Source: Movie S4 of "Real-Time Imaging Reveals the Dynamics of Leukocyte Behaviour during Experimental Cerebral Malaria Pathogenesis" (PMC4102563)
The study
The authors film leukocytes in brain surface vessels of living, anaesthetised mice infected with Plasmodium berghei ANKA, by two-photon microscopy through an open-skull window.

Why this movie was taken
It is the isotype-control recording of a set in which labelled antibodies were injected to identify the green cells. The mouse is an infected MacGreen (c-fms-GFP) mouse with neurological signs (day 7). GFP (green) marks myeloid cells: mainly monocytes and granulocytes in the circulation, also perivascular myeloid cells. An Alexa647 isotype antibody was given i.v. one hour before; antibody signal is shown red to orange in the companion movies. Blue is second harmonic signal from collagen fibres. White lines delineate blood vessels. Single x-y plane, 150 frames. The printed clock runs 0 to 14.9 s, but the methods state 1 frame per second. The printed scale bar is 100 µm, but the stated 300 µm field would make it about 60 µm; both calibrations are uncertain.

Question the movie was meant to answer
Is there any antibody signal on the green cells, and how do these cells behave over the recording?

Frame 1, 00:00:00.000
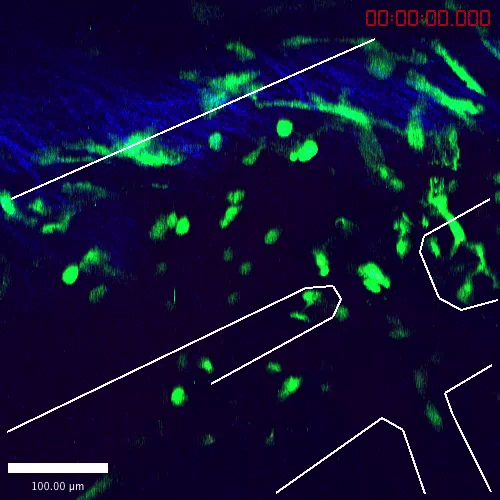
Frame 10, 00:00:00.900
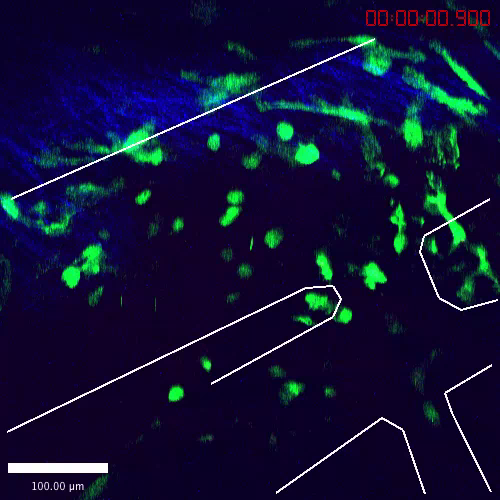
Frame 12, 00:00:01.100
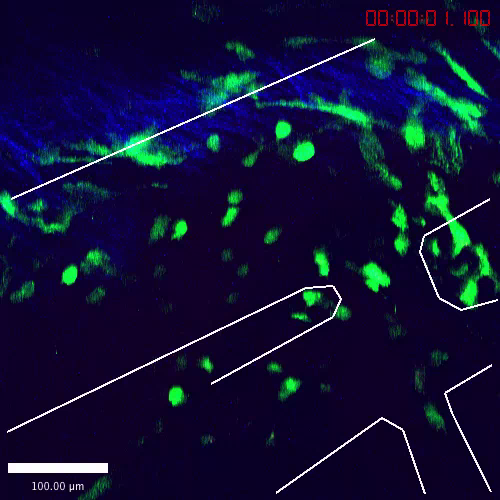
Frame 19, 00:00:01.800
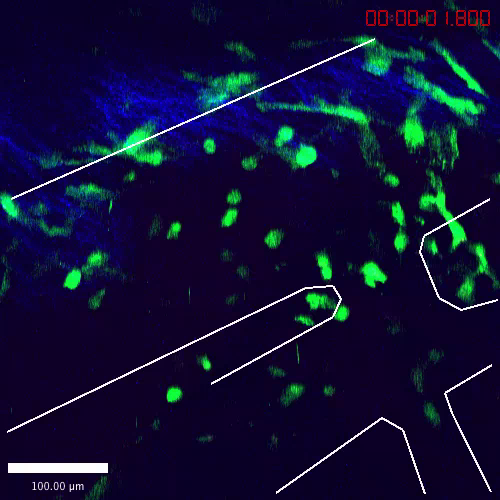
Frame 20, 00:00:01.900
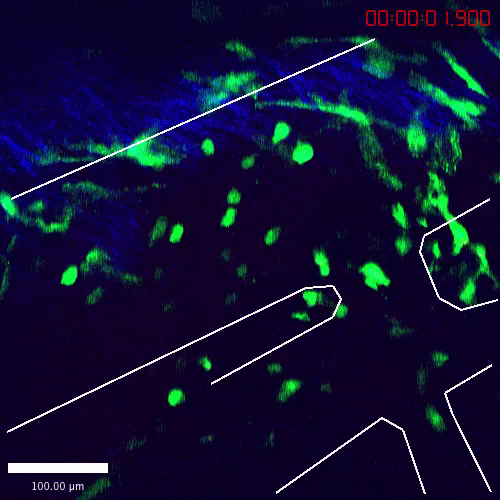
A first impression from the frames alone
Two cells follow the same oblique lane and join the same attached pair. Seen: a dim, tailed GFP+ cell below the smaller round cell creeps toward the upper cell of the mid-trunk pair. It can be followed through frames 1, 12, 20, 32, 43 and 52, and by about frame 56 it overlaps that cell, which becomes broad and lobed until about frame 64. The smaller round cell later creeps and slides along a nearly parallel path and stops beside the same pair. The notes describe the second journey but not the first. Inference: a favoured wall track, a local stopping patch, or attached cells that catch creeping neighbours. A shared flow line could also explain both paths.

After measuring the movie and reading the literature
Two creeping cells share one downstream path
In an inflamed brain venule two white blood cells creep downstream over the same stretch towards an attached pair, but a shift test shows that one such overlap is expected by chance among cells moving with the flow, and neither cell is seen to join the pair lastingly.

The movie shows a venule of a mouse with cerebral malaria, with many green myeloid cells on the wall. The claim is that two cells follow one oblique lane and join the same attached pair. The paths are real, but a special lane is not needed to explain them, and lasting joining was seen in 0 of 2 cells.

The missing test came out against the lane. Thirteen slow tracks in the trunk run with the flow, giving 78 pairs, and one pair shares a path: these two cells. When each path is shifted at random across the flow, at least one sharing pair appears in 57-63% of trials. The same criterion does find the real pair. This does not prove that no lane exists; one pair has little power.

The dim tailed cell is one object from frame 1 until it meets the upper cell of the pair at about frame 56. The smaller round cell starts upstream of it, creeps over the dim cell's starting place and slides quickly at frames 134-139. After drift correction the paths lie within a median 2 px and at most 5.6 px, against cell diameters of 12-15 px. Drift is only about 3 px.

The ending differs from the claim. The dim cell overlaps the upper cell for about eight frames and is gone between frames 63 and 64, while the lower cell stays bright. Release into the flow is likely, but leaving the focal plane is untested. The upper cell was already lobed from about frame 38-40. The second cell stops about 30 px from it, with a dark gap, and the first had passed that stopping place without settling. This speaks against a fixed stopping patch or a pair that keeps neighbours.

The ordinary account is enough. Five cells around the lane move at 130-136 degrees, in line with the flow arrow of Fig 3A. Cells that start one behind the other will retrace each other. Downstream creep also occurs in Movie S5, where no shared path was verified; S1, S3 and S6 loop too soon to test.

The source paper already describes slow rolling with the flow and parallel tracks, though not this pair. Preferred wall sites are known from cultured endothelium. I put flow-aligned creeping with chance overlap at about 88% and a true wall track at about 6%. The cause itself is untested: there is no endothelial label and no flow measurement.

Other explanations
1. Favoured wall track (endothelial or ICAM/VCAM feature). About 6%. For: paths within half a cell diameter although the cells pass many frames apart. Against: chance test; the direction is that of the neighbours; n = 1 pair. The decisive test, labelled endothelium, cannot be run here.

2. Fixed stopping patch. About 2%. Against: A passed B's stopping place at about frames 50-54 without settling, moving from -4 to +3 px along the lane relative to it; the pair itself creeps.

3. Attached cells catch creeping neighbours. About 4%. For: A overlapped the upper cell for about 8 frames. Against: A was already on the wall and did not stay; B stopped with a dark gap. Whether B was slowed by disturbed flow behind the pair is untested.

4. Dim profile is a series of different cells. Under 3%: continuous in the galleries.

5. Different depths, so that A only projects onto the upper cell. Not excluded: one plane, and A is dimmer. It concerns the contact, not the in-plane paths.

6. Drift. Rejected: about 3 px against 30-77 px, and opposite in x.

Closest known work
PMC4102563 (source; passages and figures opened) is the nearest: the same downstream slow rolling with parallel, unidirectional tracks. What is left as new is only the description of this one overlapping pair and one brief contact, which chance accounts for.

PMC10503216 (passages opened): neutrophils on cultured endothelium crawl with or against flow and use preferred exit sites tied to ICAM1/ICAM2. Same idea of preferred wall sites; differs in cell type, in vitro setting and exit rather than path.

PMC4222339 (passages opened): model of leukocyte arrest obstructing venous outflow in the same disease; no paths or cell pairs in the passages read.

PMC3281875 (abstract opening only, not opened): flow around adherent cells in a chamber; a lead only.

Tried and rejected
- Chance test of path sharing: came out against a special lane.
- First drift estimate, pinned by static overlay lines; replaced.
- First tracks of B and others started at wrong points; repeated. The lower pair cell was lost; a check tracks it from (231,212) to (219,233).
- Map of fast passing cells across the lane: no clean peak on the lane, uninformative.
- Apparent speed-up of the upper cell during contact (0.10 to 0.27 px/frame): its segmented area also rises as A merges, so not claimed.
- First run on the other movies gave duplicate tracks because they loop; only S5's unique frames were reused.
- No absolute speed is given: clock and scale are uncertain.

